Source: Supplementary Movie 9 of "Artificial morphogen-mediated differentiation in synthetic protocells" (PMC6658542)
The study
The authors use acoustic standing waves to form square arrays of initially identical, membrane-free coacervate micro-droplets, made from the polycation PDDA and ATP and stuck to a PEGylated glass base. They expose the arrays to chemicals that diffuse in from the chamber edges and test how the droplets respond. There are no living cells.

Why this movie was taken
It is one of three movies with two opposing gradients, each at a different ratio of the two chemicals. With the acoustic field off, 90 µL of SDS (a negatively charged surfactant) was injected at the left edge and 10 µL of POM (sodium phosphotungstate, a polyanionic cluster) at the right edge almost at once, both 50 mM (SDS : POM molar ratio 9.0). Single-panel, greyscale optical microscopy, no fluorescent marker. The observation window is about 10 mm from the injection points. Starting droplets average about 68 µm across, centres 110 µm apart. Frame interval and playback speed are not known here.

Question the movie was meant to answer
Does droplet appearance change under the two opposing gradients, and if so when, how, and where along the left-right axis?

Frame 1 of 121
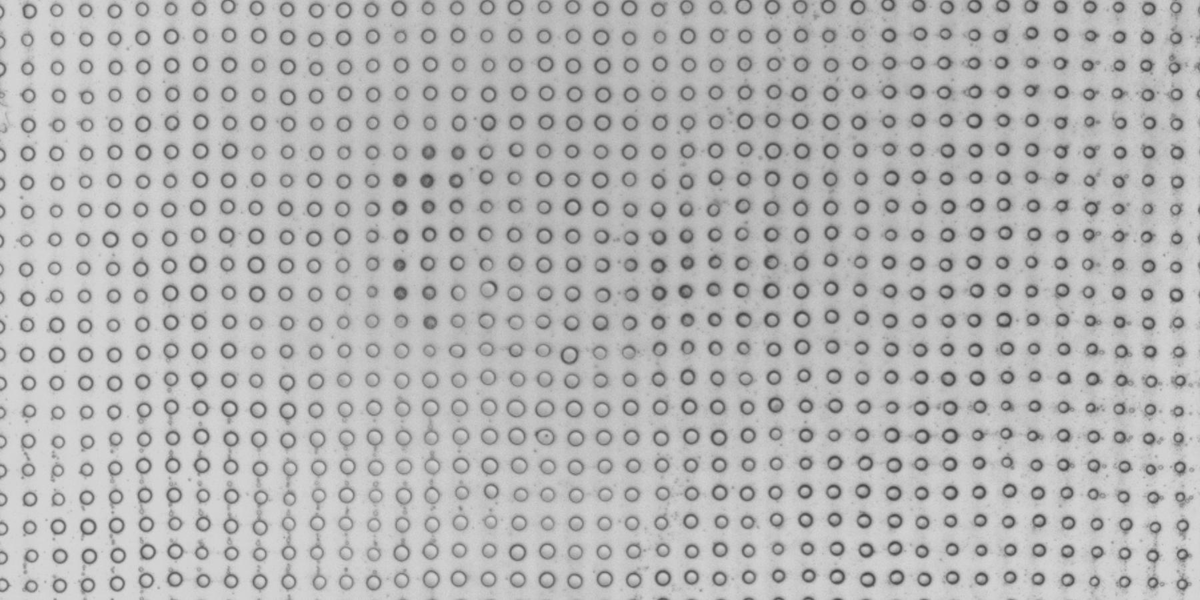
Each protocell here is a membrane-free droplet of liquid held together by charge: PDDA chains, which are positive, are bridged by negative ATP, leaving a polymer-rich phase in equilibrium with the dilute water around it. With no membrane, small anions can enter freely and compete with ATP for PDDA. The experiment exploits this by sending in two rivals from opposite sides, SDS from the left in ninefold excess and the multivalent POM cluster from the right. In other work, POM binds PDDA at the droplet surface and rebuilds PDDA/ATP droplets into membrane-bounded vesicles with a water-filled lumen (PMC6941959); SDS should also bind PDDA, probably displacing ATP and giving surfactant-polymer complexes. A droplet's fate should therefore depend on which anion reaches it first, and how much.

For now, most of the population looks unreacted. Droplets keep the square lattice left by the acoustic field and held by the glass, with smooth round outlines, clear interiors and a dark rim that comes from refraction at the liquid interface, not from a membrane. Small satellite droplets between some neighbours look like uncoalesced coacervate. Droplets toward the POM side have heavier rims and are only about 5% smaller than those in the centre, so uneven wetting or focus is likelier there than early chemistry. Two small central clusters differ: their interiors are already grey and mottled, so they have probably begun to react, far from either inlet.

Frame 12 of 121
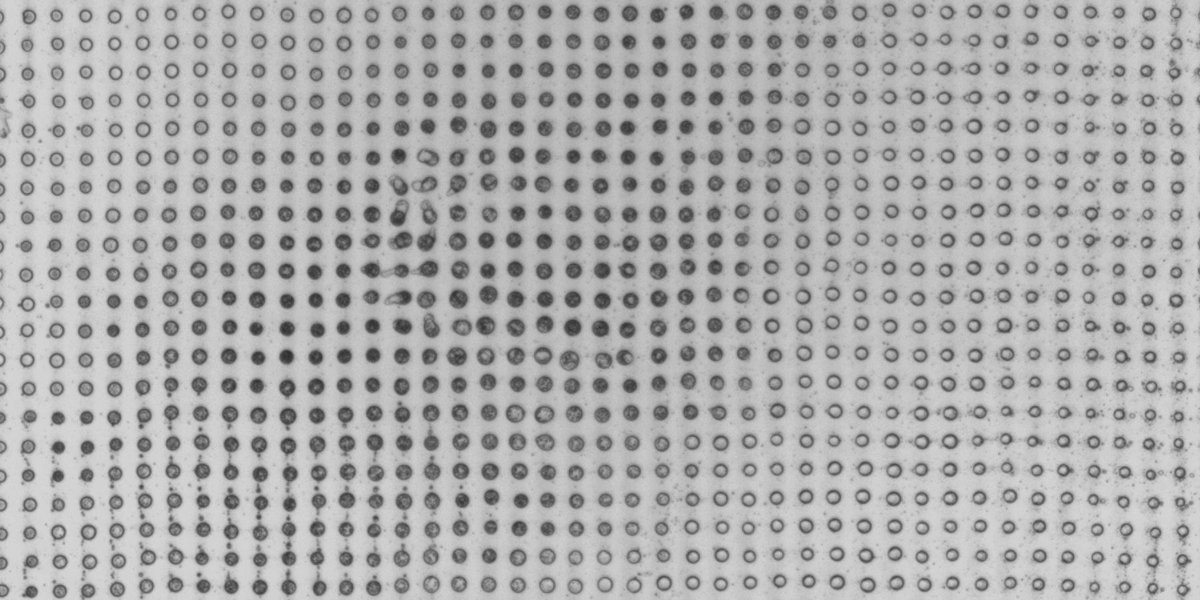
The droplets are now reacting in large numbers, and the reaction makes their interiors turbid. The two central clusters darkened further, joined into a U and then changed little for several frames, before a burst from about frame 9 carried the change outward across most of the centre and left. Separately, the columns at the SDS edge gained faint grey cores from about frames 5 to 9, but the strong darkening spreads toward that edge from the centre. The darkening droplets mostly stay round and on their lattice sites but become mottled, so they have probably formed light-scattering microdomains, as expected if an incoming anion displaces ATP and condenses PDDA.

Which anion acts is not settled by position. With POM alone (Supplementary Movie 6), droplets farthest from the POM inlet darken and elongate first, so still-clear droplets on the POM side do not point to SDS. Patchy, inside-out spread argues against a simple diffusion front; flow set up by injection may have delivered reagent unevenly. Some of the first-darkened droplets push out pale, elongated lobes. Droplets given SDS alone (Supplementary Movies 5 and 7) turn dark but stay round in place, whereas POM alone gives elongated capsules with a pale end, so POM has probably already reached these central droplets.

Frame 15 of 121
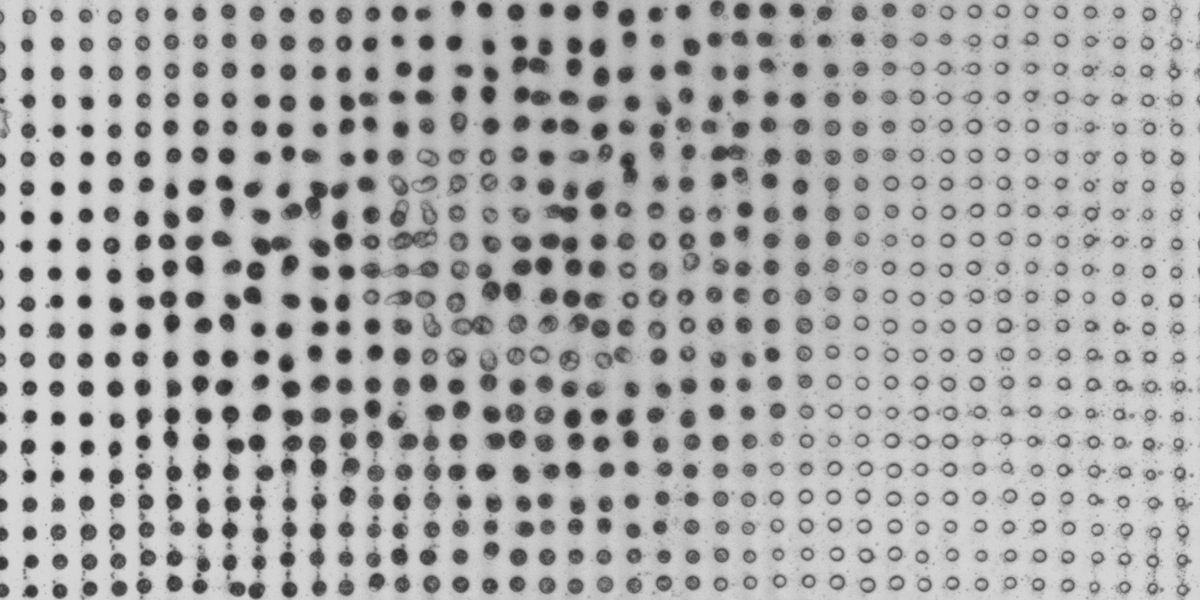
The reaction has now taken nearly the whole SDS-side half and centre, and the turbid droplets are losing their shape and position. They darken first while still round on their sites, then over the next frames many become teardrop-shaped or bulge on one side, and some slip toward neighbours until they touch. Neighbours shift in different directions, so uniform flow cannot explain it. More likely, uneven condensation of PDDA pushes fluid out on one side or weakens the droplet's grip on the PEGylated glass. Touching droplets mostly keep separate outlines, which suggests that their surfaces have stiffened.

The earliest reactors go the other way: the lobed droplets and nearby central ones become paler inside with distinct outlines. Turbidity may therefore be a passing stage, perhaps as dense material redistributes toward the surface or an internal water compartment forms, though a true membrane cannot be confirmed. The turbid zone also advances a few columns toward the POM side, where droplets remain clear and in register.

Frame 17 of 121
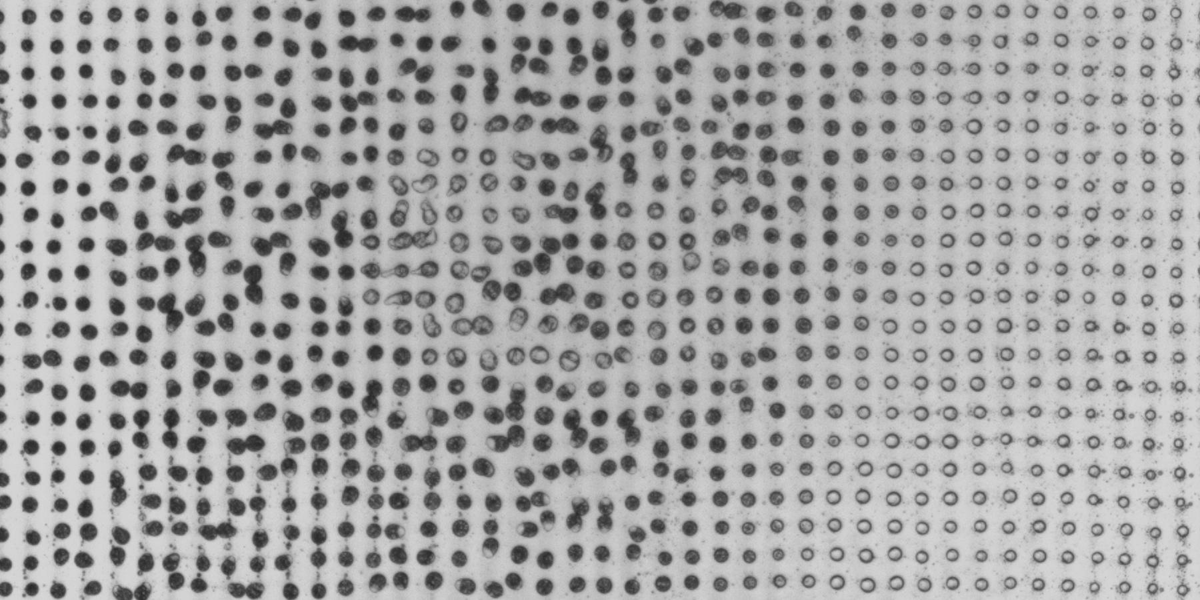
The turbid droplets are now separating internally into two parts: a dark, condensed mass at one end and a pale, fluid-filled lobe at the other. Many that were round or only slightly bulged now carry a distinct outlined cap, which supports water collecting inside a surface layer stiff enough to hold it. A likely cause is that PDDA condenses with the incoming anion while displaced ions draw in water osmotically, and the pocket bulges where the skin is weakest. The caps point in many directions, so each droplet seems to break symmetry on its own, and one-sided swelling probably shoves the dark body off its site.

This disorder spreads outward toward the SDS edge, where the outermost columns are dark but still mostly round and in register, so deformation again lags darkening. More droplets touch without visibly fusing. Turbidity gains another column or two toward the POM side, whose droplets remain clear and show no distinct response of their own.

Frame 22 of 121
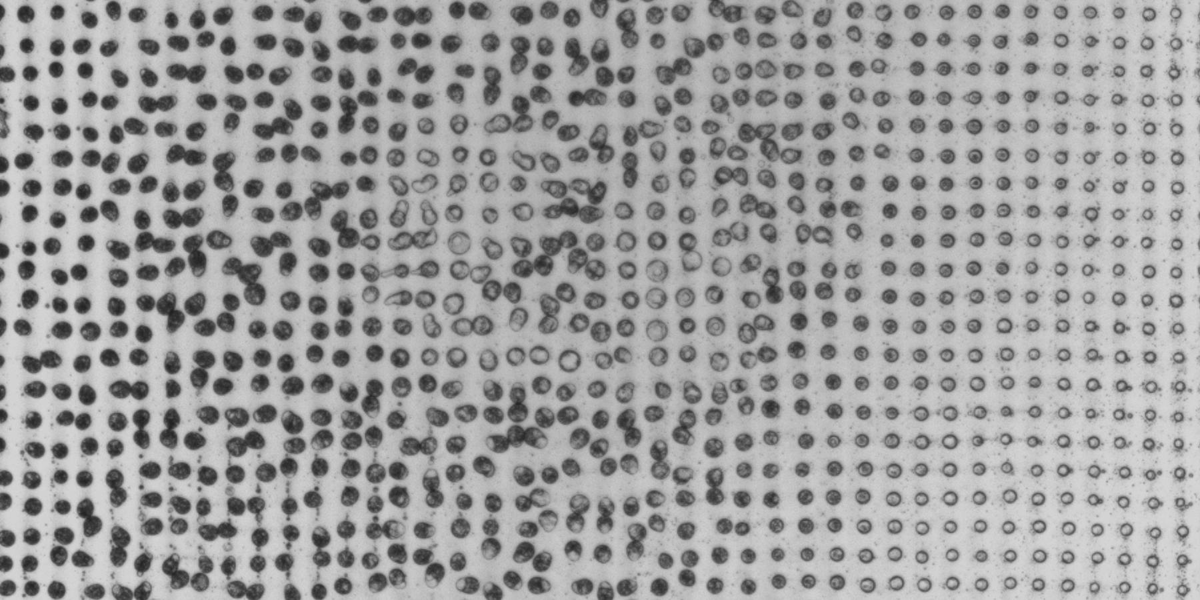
The turbid protocells are now hollowing out, supporting my earlier guess that darkness is a passing stage. Across the centre, mottled interiors clear and leave a pale lumen inside a distinct outline. One droplet loses a strand spanning its interior and becomes a single open ring, while a few others swell visibly and enclose a fainter inner ring. Condensed PDDA complex is probably retracting to the periphery or dissolving as water pockets merge, giving a vesicle-like body, though a membrane remains unproven.

Clearing is not simply a matter of time since darkening. Columns on the POM side of centre darkened late yet are already paling, whereas many nearer the SDS edge reacted earlier and remain dense, though mottled. Local anion dose, POM mixing in, or smaller droplet size could explain this. The same sequence of darkening, then bulging, keeps moving a few columns toward the POM side, where the outermost droplets still look unreacted.

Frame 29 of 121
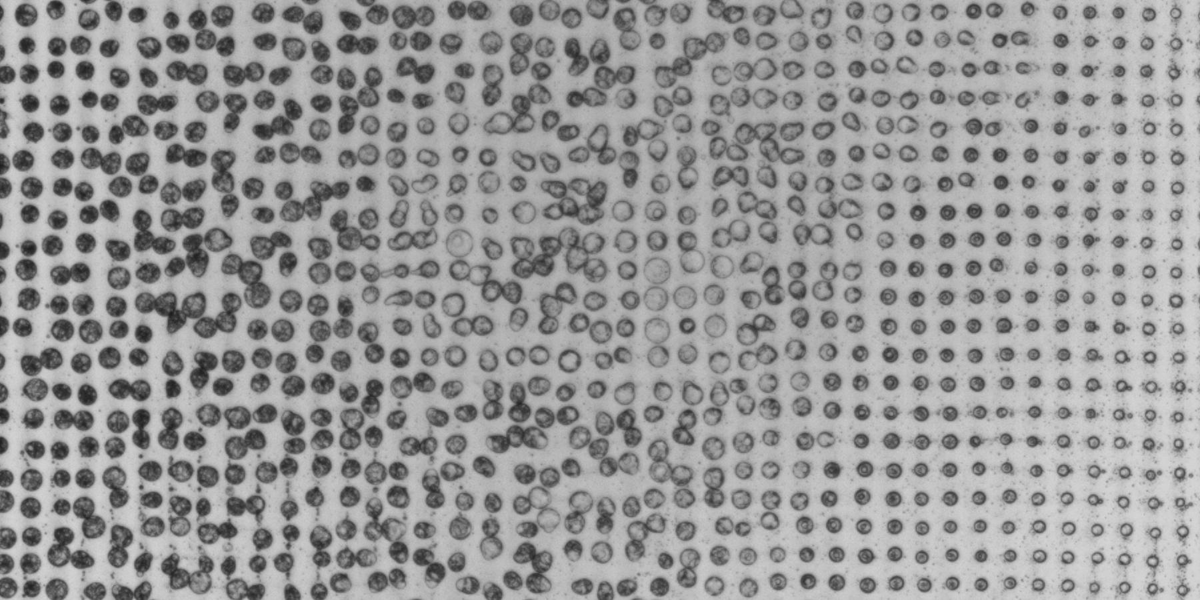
The protocells near the SDS edge are now taking up water, so their density looks more like a delay than a different fate. Frame by frame they swell gradually, and many caps and tapered ends are absorbed into rounder bodies. Their uniformly dark interiors open into pale pockets separated by dark strands, like a coarse foam. Many small water compartments are probably growing within the condensed PDDA network, driven by osmosis, instead of one lobe. Swelling neighbours press together but mostly keep separate outlines, consistent with stiff surfaces.

In the centre, a few more droplets expand into large, thin-walled rings, while one close by stays small and dark, so nearby droplets can still differ in pace or outcome.

The reaction also advances toward POM, fastest in the upper rows, where newly darkened droplets already bulge and pale. Below, droplets darken and look more compact while staying on their sites; POM may contribute, but appearance cannot separate it from early SDS action. Only the last columns remain largely clear.

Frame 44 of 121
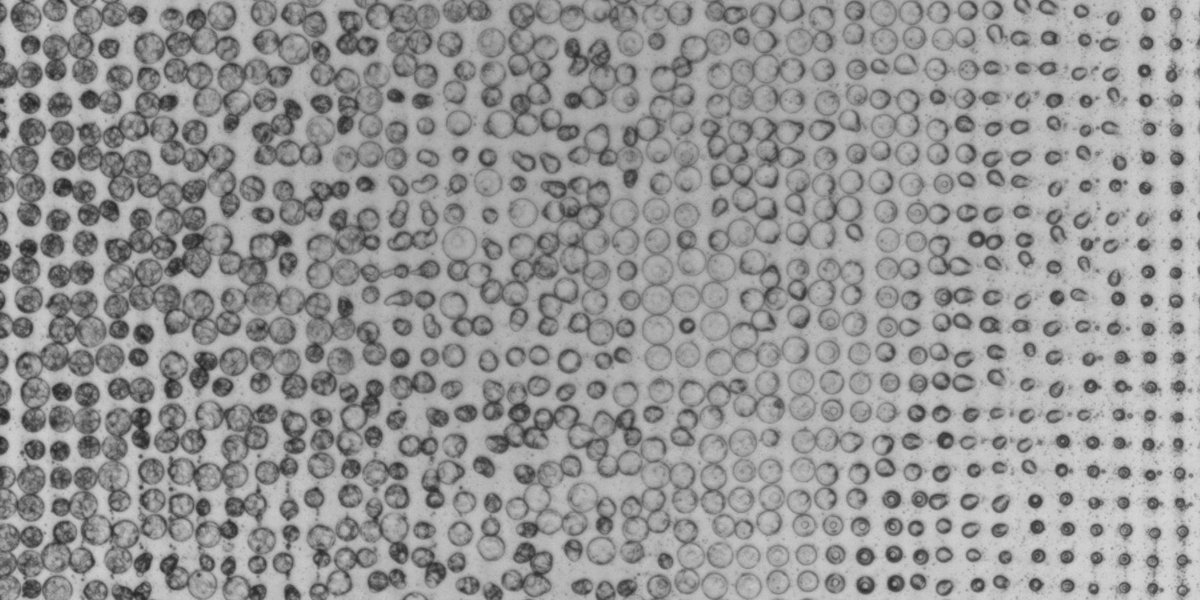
Water uptake now dominates, and the array is sorting into zones along the SDS-POM axis. Near the SDS edge the protocells keep swelling gradually, and their pale pockets enlarge until only thin strands partition the interior, supporting the foam-like, multicompartment idea. Just POM-side of centre, many expand into round, nearly empty, thin-walled bodies, some holding a faint inner ring that could be residual coacervate or the original contact patch on the glass. Many swell until they touch their lattice neighbours, yet outlines persist, so a skin probably resists fusion while osmosis inflates them. Scattered small, dark droplets barely change, perhaps because their skins leak or stayed too dense.

Several compact, dark droplets in the lower rows have since opened into rings without leaving their sites. With POM alone (Supplementary Movie 6), droplets pass through just such dark, thick-rimmed rings in place before they elongate, so a POM response there is likely. Darkening has now reached the last columns, after their inner neighbours, while droplets just inside them bulge into small teardrops. That order does not prove that SDS is arriving, because with POM alone the droplets nearest the POM inlet also react late, probably because high POM slows the rebuilding.

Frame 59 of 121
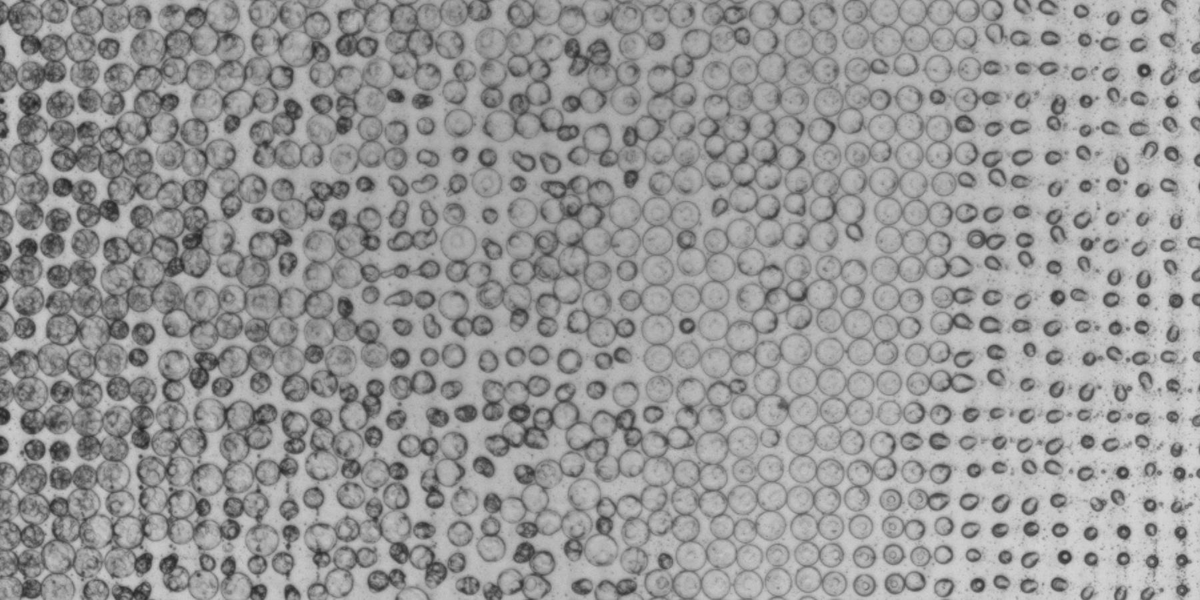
The array now splits into two swelling states with a sharp border on the POM side. On the SDS side of the border, the protocells keep taking up water: most of the last compact rings in the lower rows inflate in place, the inner rings fade, and a broad band becomes nearly uniform, thin-walled and packed at lattice spacing. Beyond it, bulging reaches the last columns, mainly in the upper rows, often within a few frames once a droplet breaks symmetry, yet the teardrops formed earlier stay small and thick-rimmed.

The border gains only about a column or two, so these bodies look held back, not just late. Starting size cannot explain it, because droplets on its two sides began within a few per cent of each other. High POM is the likelier brake: vesicles made in a gradient of POM clusters alone are contracted nearest the inlet and swollen farther away, which was put down to membranes forming at high ionic strength (PMC6941959). POM may also stiffen the skin, and a low SDS dose could add to the effect.

Near the SDS edge, swelling is slower; dark strands thin and interiors pale, but many compartments and some dense bodies persist.

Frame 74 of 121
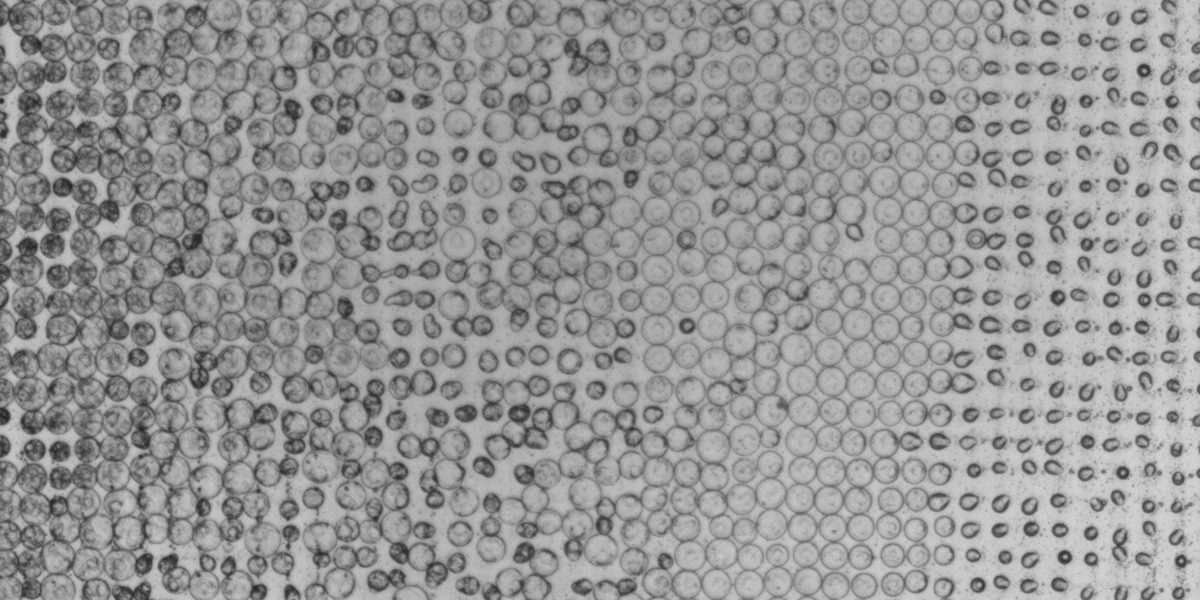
The system is slowing toward a plateau. In the expanded band the protocells have little further to go: most already fill their lattice spacing, and mainly late starters in the lower rows, beside the border, still inflate into thin-walled rings as their inner rings shrink or fade. Swelling may be stalling because the osmotic difference has run down, or because the skins and neighbours now resist further expansion.

The liveliest changes are at the POM end. Several of the last round, dark droplets there break symmetry within a few frames, slip off their sites and become small teardrops, one pair coming to touch, while a few stay compact and dark. The border itself gains at most a few droplets. Beyond it, the teardrops stay small and thick-rimmed even though neighbours one column away have fully inflated, which strengthens the case for arrested swelling over mere delay. An effect of high POM on the skin or on the osmotic balance remains the likely explanation; a low SDS dose is not excluded.

Near the SDS edge, protocells still loosen slowly, their interiors paling while strands and compartments persist. Here too, compact dark bodies and swollen ones sit side by side, and touching outlines remain separate, so most protocells keep the form they have already taken.

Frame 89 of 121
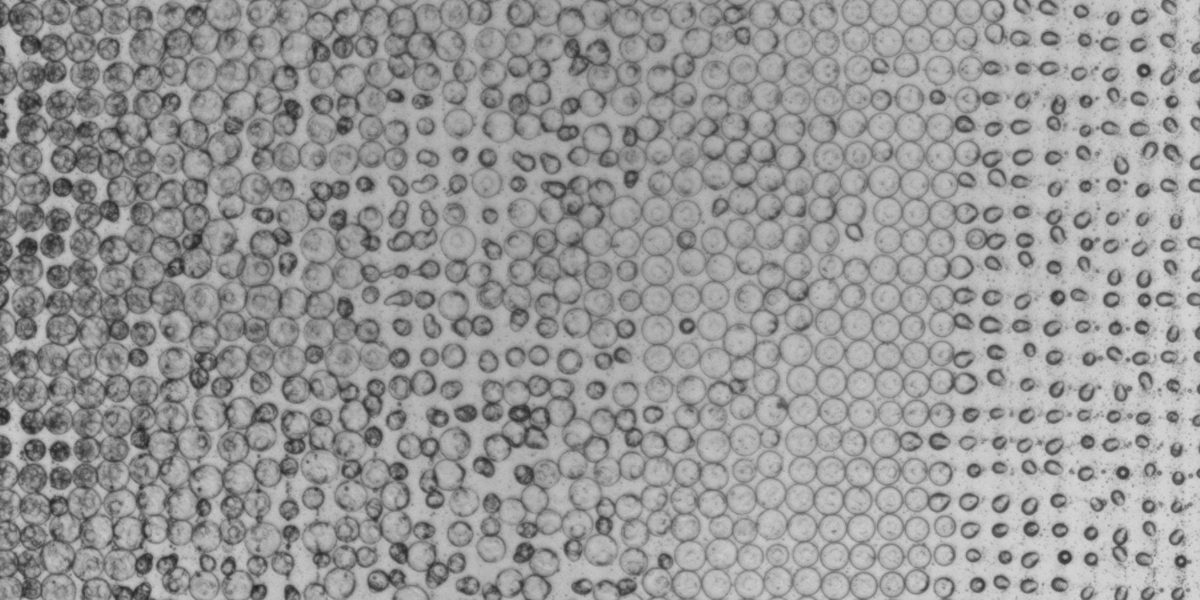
The system is nearly, but not completely, at rest: most protocells keep the size, outline and site they had, while a minority go on adjusting slowly. Near the SDS edge, foam-like bodies still pale and some compact bodies begin to open. Beside the border a few single bodies are still swelling, including one large teardrop that slowly rounds up, though the border as a whole does not advance. In the centre, a small group of touching bodies shifts together abruptly around frame 77 and then holds, so slowly growing neighbours can still shove one another.

What stays still helps explain what halts swelling. Crowding may matter in the packed, expanded band, but most of the thick-rimmed teardrops toward POM and the small rings and dark bodies in the centre have open space around them and still do not grow. Their limit is therefore probably internal, either a stiff skin or a spent osmotic difference. Small and inflated neighbours share nearly the same bath, so each body seems largely locked into the structure its own reaction history produced. For the teardrops, arrest now looks much likelier than delay, although POM's role remains inferred.

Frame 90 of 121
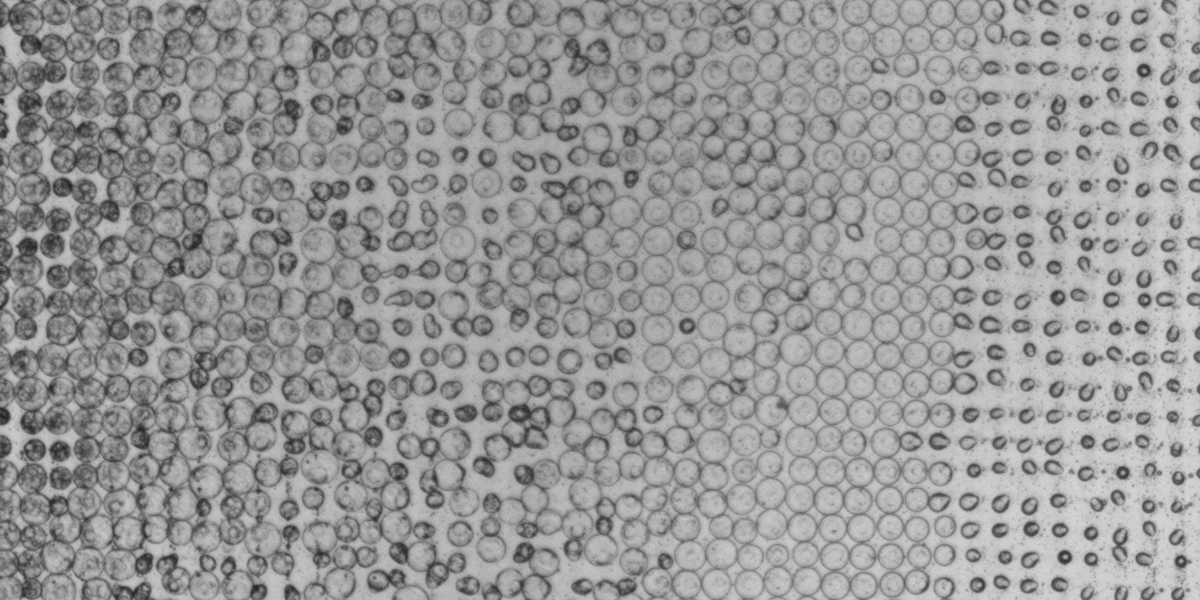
The protocells do not visibly change over this single-frame step: each keeps its size, outline and neighbours, and the border on the POM side stays put. So short an interval cannot show whether a very slow drift continues.

The shapes that persist are still informative. In the centre, comma-shaped and tapered bodies, including one drawn out into a thin neck that reaches toward its neighbour, remain as irregular as before. Interfacial tension would normally round up a simple liquid coacervate, and would pinch off or retract such a neck. These bodies have therefore probably set into a gel-like or solid-skinned complex, which favours a stiff skin over a spent osmotic difference alone as the reason they stay small. The images cannot show what the skin is made of, or whether SDS or POM hardened it.

